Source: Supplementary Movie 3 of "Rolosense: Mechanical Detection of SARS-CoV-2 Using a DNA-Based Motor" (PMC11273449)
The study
The authors build micrometre-sized beads coated with DNA "legs" that bind RNA on a gold-coated chip. The enzyme RNaseH cuts the bound RNA, which powers rolling of the bead. Beads and chip also carry aptamers that bind viruses, and the authors test whether bead motion can be used as a virus readout. There are no cells.

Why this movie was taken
It is one condition of a test with two bead types in one tube: 5 µm silica beads with an influenza A aptamer and 6 µm polystyrene beads with a SARS-CoV-2 spike aptamer. The chip carries both aptamers. Here the mixture was incubated with UV-inactivated SARS-CoV-2 WA-1 only (10^7 copies/mL, 30 min, PBS with 1.5 mM Mg2+). Bright-field, single panel, 20x objective, one frame per 5 s; the printed clock runs from 00:00 to 30:00 (min:s). Bead types are told apart by size and contrast. Coloured outlines and lines are particle-tracking overlays; the paper gives no meaning for individual colours here. A white scale bar is shown, length not stated.

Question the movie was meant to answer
How does each of the two bead types behave over 30 min after exposure to this virus?

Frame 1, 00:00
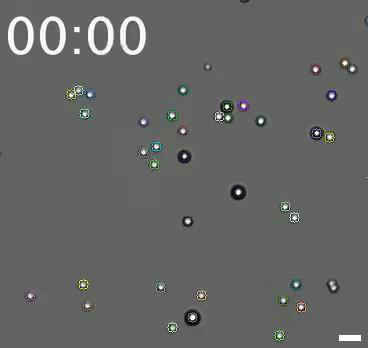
This is a synthetic DNA motor system. Each bead's DNA legs hybridise to RNA on the chip, and RNaseH cuts only the RNA strand of those hybrids. The freed legs then bind uncut RNA next to them, so the bead rolls away from the track it has consumed, a burnt-bridge ratchet powered by RNA hydrolysis. The aptamers add a possible brake: a virion held by aptamers on both bead and chip would tether the bead, and it stalls if the motor's force cannot break that link.

With only SARS-CoV-2 present, the experiment probes selectivity: the spike-aptamer polystyrene beads should be held, while the influenza-aptamer silica beads should keep rolling. The virions, about 100 nm across, cannot be seen here, so binding must be inferred from motion.

At 00:00 the motors lie scattered on the chip, mostly singly, with a few close or touching groups whose members could hinder one another. The few large, heavily dark-rimmed beads are probably polystyrene, which is bigger and refracts more strongly; the many smaller, paler ones are probably silica. Some intermediate beads are ambiguous, since focus also alters the rim. No bead has a trajectory yet, so this frame sets starting positions and cannot separate stalled from active motors.

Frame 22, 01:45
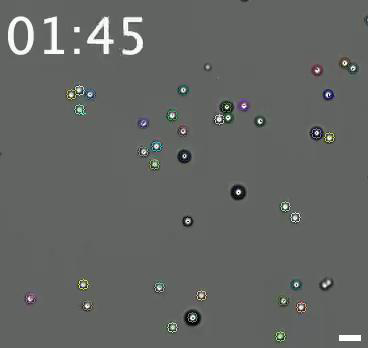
A minority of motors have started rolling, so RNaseH is probably already cutting RNA beneath them. The clearest single mover, a pale, probably silica bead below the left-hand cluster, has advanced about half its diameter, leaving a short trail, which fits legs finding uncut RNA ahead. One bead at the upper right first drifts slightly one way, then moves back past its start; a few other pale beads creep by only a fraction of their width.

The touching pair at the lower right shifts while turning through roughly a right angle, always in the same sense. Perhaps its two beads pull unequally on the track, or one holds while the other swings around it.

The large dark beads, probably polystyrene, have not measurably moved. That fits virus tethering, but most pale beads are nearly still too, so the difference between types is not yet established. Slow starting, weak leg activity or nonspecific sticking could hold either type.

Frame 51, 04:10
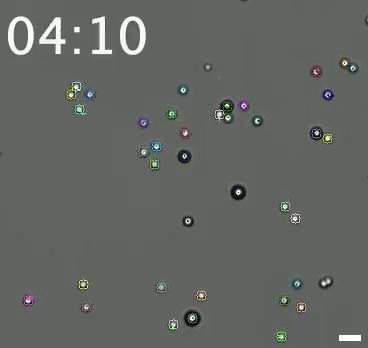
More motors are now rolling, each in its own direction, which fits independent burnt-bridge steps on local RNA better than fluid flow or stage drift, either of which would carry neighbours together. Several pale, probably silica beads advance by about a quarter to half their diameter. The top bead of the left-hand cluster barely moves until after 03:45, then shifts away from one neighbour while staying beside the other. After about 03:00, a pale bead in the central group rolls along the flank of its large dark neighbour.

Motion is intermittent: the bead below the left-hand cluster, the earlier clear mover, has stopped. With no influenza virus added, this pause probably reflects exhausted local RNA, poor leg engagement or nonspecific sticking.

The isolated large dark beads stay put, as spike-mediated tethering predicts. Many pale beads are also still, and one ambiguous intermediate bead right of the central group creeps, so selectivity remains only suggestive.

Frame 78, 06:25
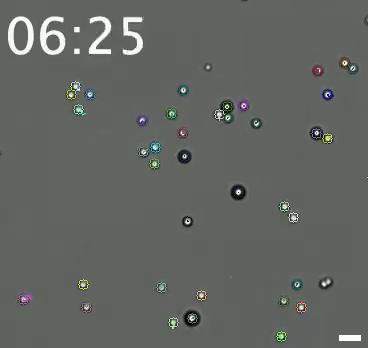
RNaseH-driven rolling continues, but in bursts and only on some motors. The fastest mover is the lone pale, probably silica bead at the far lower left. It rolls outward by about a third of its diameter, mostly before 05:20, then slows. Another pale bead, above the isolated dark bead near the centre, creeps sideways, while its neighbour farther left barely moves until about 05:40 and then heads off at an angle. These different start times and headings fit each bead's legs meeting its own patch of uncut RNA.

Pauses are reversible: the bead below the left-hand cluster shifts slightly again late on, so its stall was probably weak engagement or local sticking rather than a permanently spent track. The touching pair at the lower right no longer turns appreciably.

The largest dark beads, probably polystyrene, remain fixed, consistent with spike-mediated tethers. The ambiguous bead right of the central group advances mainly after 05:20, however, and many pale beads still hold, so nonspecific stalling remains possible.

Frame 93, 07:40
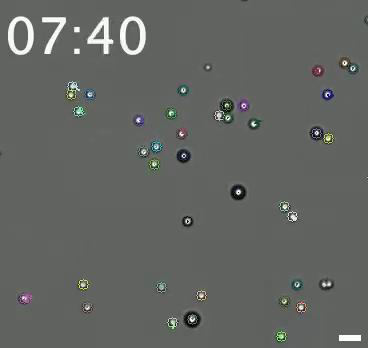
RNaseH-driven rolling is continuing in short bursts, and different motors are now active. The top bead of the left-hand cluster, probably silica, first moves up and over its touching neighbour by about 07:00, then settles almost directly above it. Contact with a still bead may be steering it, though local RNA could also set this curved path. The pale bead near the middle that started late wavers until about 07:00, then rolls steadily outward by roughly a third of its diameter, as expected once legs find uncut RNA on one side. The fast lower-left bead has essentially stopped.

The lower-right touching pair, still through most of the interval, swings back by 15 to 20 degrees between 07:30 and 07:40, against the sense of its first turn. Its earlier halt was only a pause, and its turning can reverse, so no fixed sense of rotation drives it.

The large dark beads, probably polystyrene, shift by less than a tenth of their diameter without sustained travel, consistent with virus tethers that allow slight play, though tracking jitter could contribute. The ambiguous bead right of the central group advances, mainly after 07:15, and many pale beads remain stalled, so selectivity is still unproven.

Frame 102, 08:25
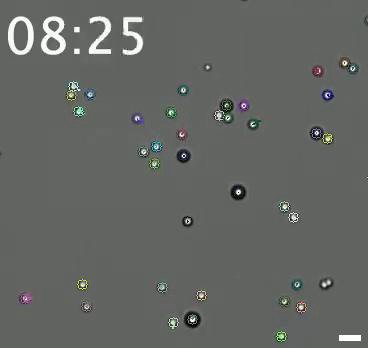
RNaseH-driven rolling is weak over these 45 seconds, with short bursts on only a few motors. The late-starting pale bead between the left-hand cluster and the centre, probably silica, bends off its straight run by roughly 45 degrees and advances by roughly a fifth of its diameter, mostly before about 08:00, then nearly stops. The bend still carries it away from cleaved RNA, as a burnt bridge allows, since uncut RNA on either flank is as good as RNA straight ahead; what ends each burst is unknown.

In the close pair of pale beads right of centre, the lower one holds until about 07:55, then steps slightly away from its partner, which stays put. Only one of the two moves, so flow or stage drift is unlikely. The lower-right touching pair undoes its last turn, swinging back by 15 to 20 degrees to its earlier tilt with little net travel. It rocks rather than spins here, which could be unequal pull or a pivot about one held bead.

The large dark beads, probably polystyrene, stay fixed, as spike-mediated tethers predict. Most pale beads also barely move, so this interval adds little evidence for selectivity.

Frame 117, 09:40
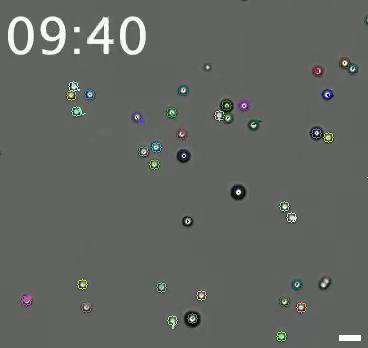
RNaseH-driven rolling resumes in several motors that had paused, so their earlier stalls did not mean the legs or enzyme had failed. The bead below the left-hand cluster, probably silica, rolls sideways by about a quarter of its diameter, mainly between 08:40 and 09:15, then slows. The lower-left bead, formerly the fastest, also restarts, but it heads back toward its starting side, close beside its own outgoing track, by about a fifth of its diameter. Its first pass probably left some RNA uncut on that flank, since a fully burnt bridge would not draw it back.

In the close pair right of centre, the lower bead shifts until about 09:15 to lie more directly below its still partner, perhaps because that neighbour or the local RNA limits its path. The lower-right touching pair tilts more steeply, from about 15 to 45 degrees, with little net travel, again suggesting unequal pull or a pivot.

The isolated large dark beads, probably polystyrene, stay put, as spike-mediated tethers predict. Restarts so far come mainly from pale beads, which modestly favours selectivity, but many pale beads remain stalled.

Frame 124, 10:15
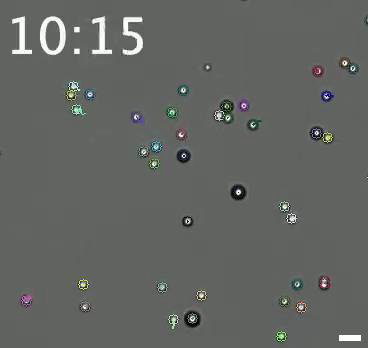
RNaseH-driven rolling is slow over these 35 seconds, and the few active motors each move by a fifth of their diameter or less. The most useful comparison is at the bottom of the field. A pale, probably silica bead creeps past the largest dark bead, probably polystyrene, which does not move. Both sit in the same buffer on nearly the same patch of chip, so a local loss of enzyme is unlikely to explain the dark bead's stall. A spike-mediated tether would, though a larger bead could also simply stick harder.

The single bead at the upper right, of uncertain type, slides slightly sideways, mostly before 10:00, then holds. The bead below the left-hand cluster barely moves until a small step toward the cluster at the end, at an angle to its earlier sideways run.

The lower-right touching pair swings from tilted to nearly upright, mainly by 10:00, with little net travel, again fitting unequal pull or a pivot. Most other pale beads stay put.

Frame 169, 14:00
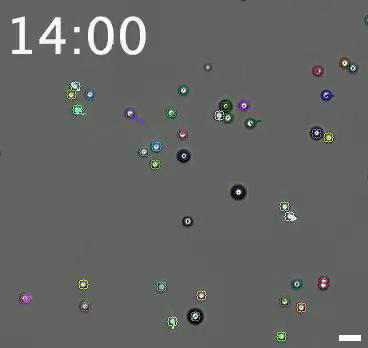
RNaseH-driven rolling now includes one of the large dark beads. The largest, near the bottom and probably polystyrene, nudges by about a tenth of its diameter near 11:00, waits, then creeps outward between about 12:00 and 13:20, in all roughly a quarter of its diameter, and stops. I treated its earlier stillness as consistent with a spike-mediated tether; it now looks at most partly or reversibly held, perhaps by a few links that stretched or broke. A bead with no captured virus that started late is also possible. The other large isolated dark beads stay fixed.

The pale bead beside it steps back along its own trail between 10:50 and 11:30. A strict burnt bridge should prevent that, so some RNA probably remained uncut, or the bead was loosely attached.

The strongest run is again the pale bead between the left-hand cluster and the centre, probably silica. It slips back slightly, dithers until about 12:45, then rolls more than half its diameter, fastest after 13:20. Most pale beads still barely move, so selectivity looks weaker in this field.

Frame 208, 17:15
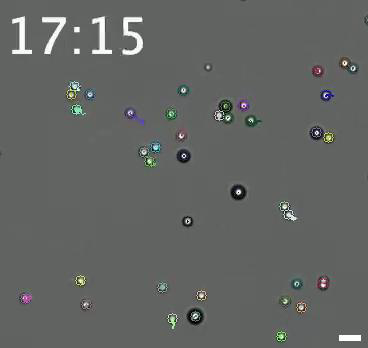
RNaseH-driven rolling has passed to other pale motors, probably silica. In the loose trio left of the isolated dark bead near the centre, the lowest bead creeps sideways until about 15:05, pauses, then turns toward its two neighbours after 16:40, ending about half a diameter away. The upper bead of the lower-left pair holds until about 16:10, then rolls roughly a third of its diameter or slightly more in a few steps over the next minute. Such late starts mean stillness alone cannot identify a virus-held bead; some motors probably wait for their legs to engage uncut RNA or for weak sticking to give way.

The pale bead beside the largest dark one moves away from its trail again, so its earlier backward step was temporary. The former strongest runner between the left-hand cluster and centre has stalled.

The largest dark bead, probably polystyrene, has stopped again, and the other isolated dark ones stay fixed. Renewed or remaining spike-mediated tethers could explain this, as could ordinary stalling. The contrast with restarting pale beads modestly favours selectivity.

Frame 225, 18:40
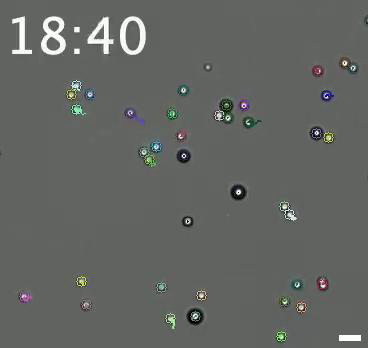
RNaseH-driven rolling is slow and spread across several motors, with no single strong run. The ambiguous bead right of the central group, of uncertain type, is among the farthest movers, creeping toward that group by about a quarter of its diameter from roughly 17:45. In the loose trio, the lowest bead, probably silica, keeps closing on its neighbours, so its late turn was a sustained heading rather than jitter.

The pale bead beside the largest dark one holds until about 18:25, then steps sideways, away from that neighbour and roughly at right angles to its old trail. Legs finding uncut RNA on that flank would explain the turn, though release of a sticky contact could also redirect it. The single lower-left pale bead and the upper bead of the pair near it shift by only about a fifth of their diameter.

The isolated large dark beads, probably polystyrene, stay fixed, including the one that crept earlier. This still fits spike-mediated tethers, but the former strongest pale runner is equally still, so stillness alone cannot show virus capture.

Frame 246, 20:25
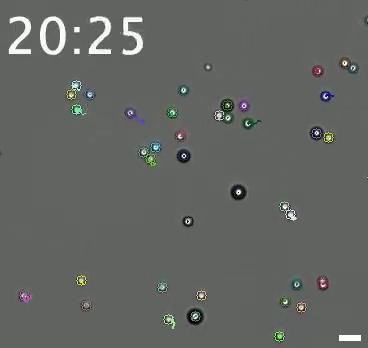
RNaseH-driven rolling has become slow and fragmentary: no motor travels more than about a fifth of its diameter in 105 seconds. The clearest mover is again the pale, probably silica bead beside the largest dark one. It holds until about 19:50, then continues sideways away from that neighbour, so its earlier turn was a lasting new heading, as expected if uncut RNA lies on that side. The lowest bead of the loose trio keeps creeping inward until it nearly touches its neighbours, which may soon block it. The single upper-right bead stays put until a small late step. The left-hand cluster and the former strongest runner do not measurably move.

The isolated large dark beads, probably polystyrene, stay fixed. The dark bead in the central group shifts by about a tenth of its diameter, which could be play in a tether, a weak step or tracking jitter. Spike-mediated tethering remains possible, but with pale beads so slow too, this interval adds little evidence for selectivity. Depleted nearby RNA, falling enzyme activity or nonspecific sticking could explain the general slowness.

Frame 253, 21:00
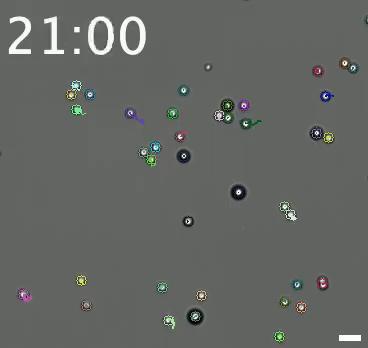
RNaseH-driven rolling stays sparse over these 35 seconds, with two clear movers that both hold until about 20:40. The ambiguous intermediate bead right of the central group then steps toward that group by roughly a fifth of its diameter along its established heading, and nearly stops again. The lower-left pale bead, probably silica, leaves the patch where its track had doubled back on itself, moving outward by a similar distance. Both directions fit legs reaching uncut RNA beyond the consumed track, so some enzyme activity and fuel remain. The earlier slowness is therefore unlikely to mean that the whole system has run down.

The lowest bead of the loose trio stops closing on its neighbours, perhaps because they now obstruct it, though ordinary stalling would look the same. The pale bead beside the largest dark one also pauses its sideways run.

The large dark beads, probably polystyrene, stay fixed, as spike-mediated tethers predict. Most pale beads do too, so this short interval barely tests selectivity.

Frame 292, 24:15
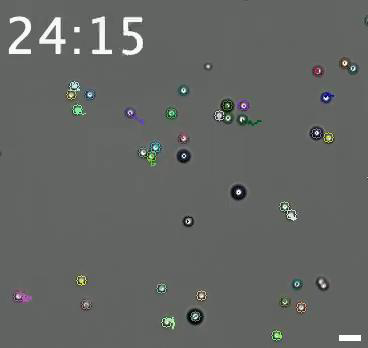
RNaseH-driven rolling has picked up again in several motors, so fuel and enzyme persist past 24 minutes. The ambiguous bead right of the central group closes on that group by nearly half its diameter, mostly before 22:40. The lower-left pale bead, probably silica, travels a similar distance, stepping early, creeping, then moving again near the end. From about 23:20 the single upper-right bead, of uncertain type, also turns off its sideways path, by about a quarter of its diameter.

The lowest bead of the loose trio holds until about 21:30, then moves into the gap between its neighbours and stops by 22:40, so they had not fully blocked it as I suggested. The pale bead above the isolated dark one near the centre reverses sideways just beyond its old trail, perhaps onto RNA its first pass missed. The lower-right pair tilts past upright between about 21:40 and 22:25, then holds.

The large dark beads, probably polystyrene, stay fixed while pale neighbours restart, modestly supporting spike-mediated tethers, though stronger nonspecific sticking would look alike and many pale beads remain still.

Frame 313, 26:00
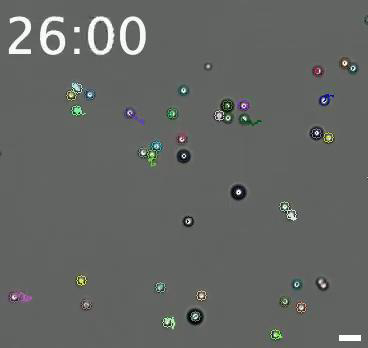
RNaseH-driven rolling continues at 26 minutes, mostly as small steps. The lower-left pale bead, probably silica, is the farthest mover: it rolls steadily outward by more than a third of its diameter, away from its doubled-back track, as expected if uncut RNA lies ahead. The single upper-right bead, of uncertain type, carries on along its new line, at a steep angle to its old sideways path, by about a quarter-diameter, mostly by 25:10, then nearly stops.

Two motors partly retrace their paths. The top bead of the left-hand cluster swings from above its touching neighbour toward the gap beside the other one, and the ambiguous bead right of the central group backs up slightly after 24:50. A perfect burnt bridge forbids this, so these beads probably left uncut RNA behind, or swung on a few remaining links.

The large dark beads, probably polystyrene, show no measurable motion, while several pale ones creep. This again modestly favours spike-mediated tethers, though stronger nonspecific sticking would look alike, and many pale beads also hold.

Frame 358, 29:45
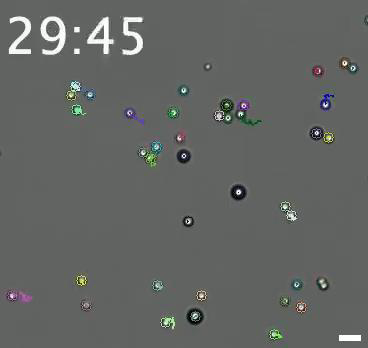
RNaseH-driven rolling persists almost to the end of the run, so some enzyme and uncut RNA remain. The ambiguous bead right of the central group goes farthest, about half its diameter. Its backing up was temporary: it turns into the gap between its neighbours, mainly after 27:50. The single upper-right bead creeps along its turned path from about 27:15, with a larger step after 29:10.

The lowest bead of the loose trio, probably silica, backs out of its gap onto its old track, mostly after 28:30. The top bead of the left-hand cluster also reverses its recent swing late on. Leftover RNA or a few loose links could allow such returns, so the ratchet here is leaky.

The large dark beads, probably polystyrene, stay fixed; over the run only the largest clearly crept, once. This fits spike-mediated tethers, but many pale beads barely moved either. Selectivity is therefore suggestive here; a no-virus control and confirmed bead identities are needed to exclude ordinary sticking.

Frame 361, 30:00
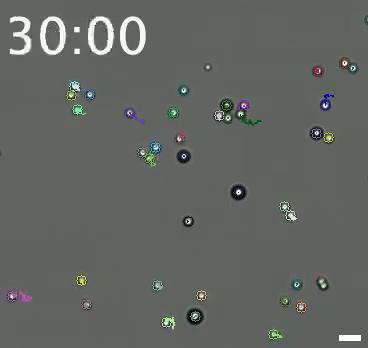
No motor takes a clear step in these last 15 seconds; the active beads, including those right of the central group and at the upper right, shift by less than about a tenth of a diameter. Earlier bursts took tens of seconds to minutes, so this short pause cannot show that RNaseH or RNA has run out.

Over 30 minutes, 10 of 32 tracked paler beads, probably mostly silica, ended more than half a diameter from their start, in brief runs, while the rest hardly travelled. None of the six dark beads did, and only the largest crept, as expected if captured SARS-CoV-2 links spike aptamers to the chip.

Rim width helps with bead type. Three dark beads are about 1.2 times as wide as the pale ones, as 6 and 5 µm beads should be. The two darkest are about 1.35 to 1.45 times as wide, so they may be oversized, doublets or out of focus, and one dark bead is only pale-bead width. The mobile intermediate beads have the pale width and are probably silica. Selective stalling therefore remains plausible, but six dark beads are too few to prove it.

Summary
This is a cell-free DNA motor. The bead's DNA legs bind RNA on the chip, RNaseH cuts the RNA in those hybrids, and the freed legs reach uncut RNA, rolling the bead away from spent track. A virion gripped by aptamers on both bead and chip could act as a brake; a commentary on this assay says the motor's force, about 100 pN, cannot break that link (PMC11273450).

Several motors had started by 01:45. Motion then came in short bursts with long pauses and independent headings, arguing against flow or drift. A pale, probably silica bead between the left cluster and the centre made its strongest run before 14:00, then stalled. A pale bead at the lower left advanced most after about 21:00. An intermediate bead crept toward the central group throughout, having covered about two-thirds of its travel by 21:00. These two ended roughly 1.5 to 2 diameters from their starts. Enzyme and RNA therefore lasted late into the run. Most other beads moved less than one diameter. The dark beads, probably polystyrene, stayed fixed, except the largest, which crept a quarter-diameter, mostly between 12:00 and 13:20.

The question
The movie answers it partly. Ten of 32 tracked paler beads ended more than half a diameter away, against none of six dark ones. This is the expected direction if SARS-CoV-2 tethers spike-aptamer polystyrene beads and leaves influenza-aptamer silica beads free. The mobile intermediate bead has the width of the pale beads, so it is probably silica too.

The separation is not clean. Most pale beads also barely moved, and even the fastest averaged only about 0.3 µm/min if pale beads are 5 µm, whereas these motors can exceed 1 µm/min (PMC11273450). Six dark beads are too few for a firm test, and the two darkest look oversized. Two other movies of the same test, whose conditions I could not confirm, help: in one, most beads of both types travel more than half a diameter, so dark beads are not always stuck; in another, some dark beads travel while pale ones hold, the reverse of this field. Virus binding is never seen, so sticking could still explain some stalls.

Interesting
The leg–RNA ratchet appears leaky. Some beads stepped back along their tracks, including the pale bead beside the largest dark one (10:50–11:30) and the lowest trio bead (after 28:30). Uncut RNA or slack links could allow this. I am fairly sure of the reversals, unsure of the cause. Fluorescent RNA would show whether tracks are fully cut, and RNaseH dose could be varied.

The largest dark bead barely shifted for 11 to 12 minutes, crept, then stopped. A few virus tethers may have broken and re-formed, but late release from sticking is equally possible. Confidence is low; virus titration with labelled virions and free competing aptamer would test it.

The lower-right touching pair shifted more than half a bead diameter while turning through about 85 degrees in the first 01:45, then turned on and off, with a brief reversal at 07:30–07:40, and ended about one diameter from its start. Its two beads may pull unequally, or one may be held. The turning is clear, its mechanism a guess. Pairs of known composition, with and without virus, would separate these.

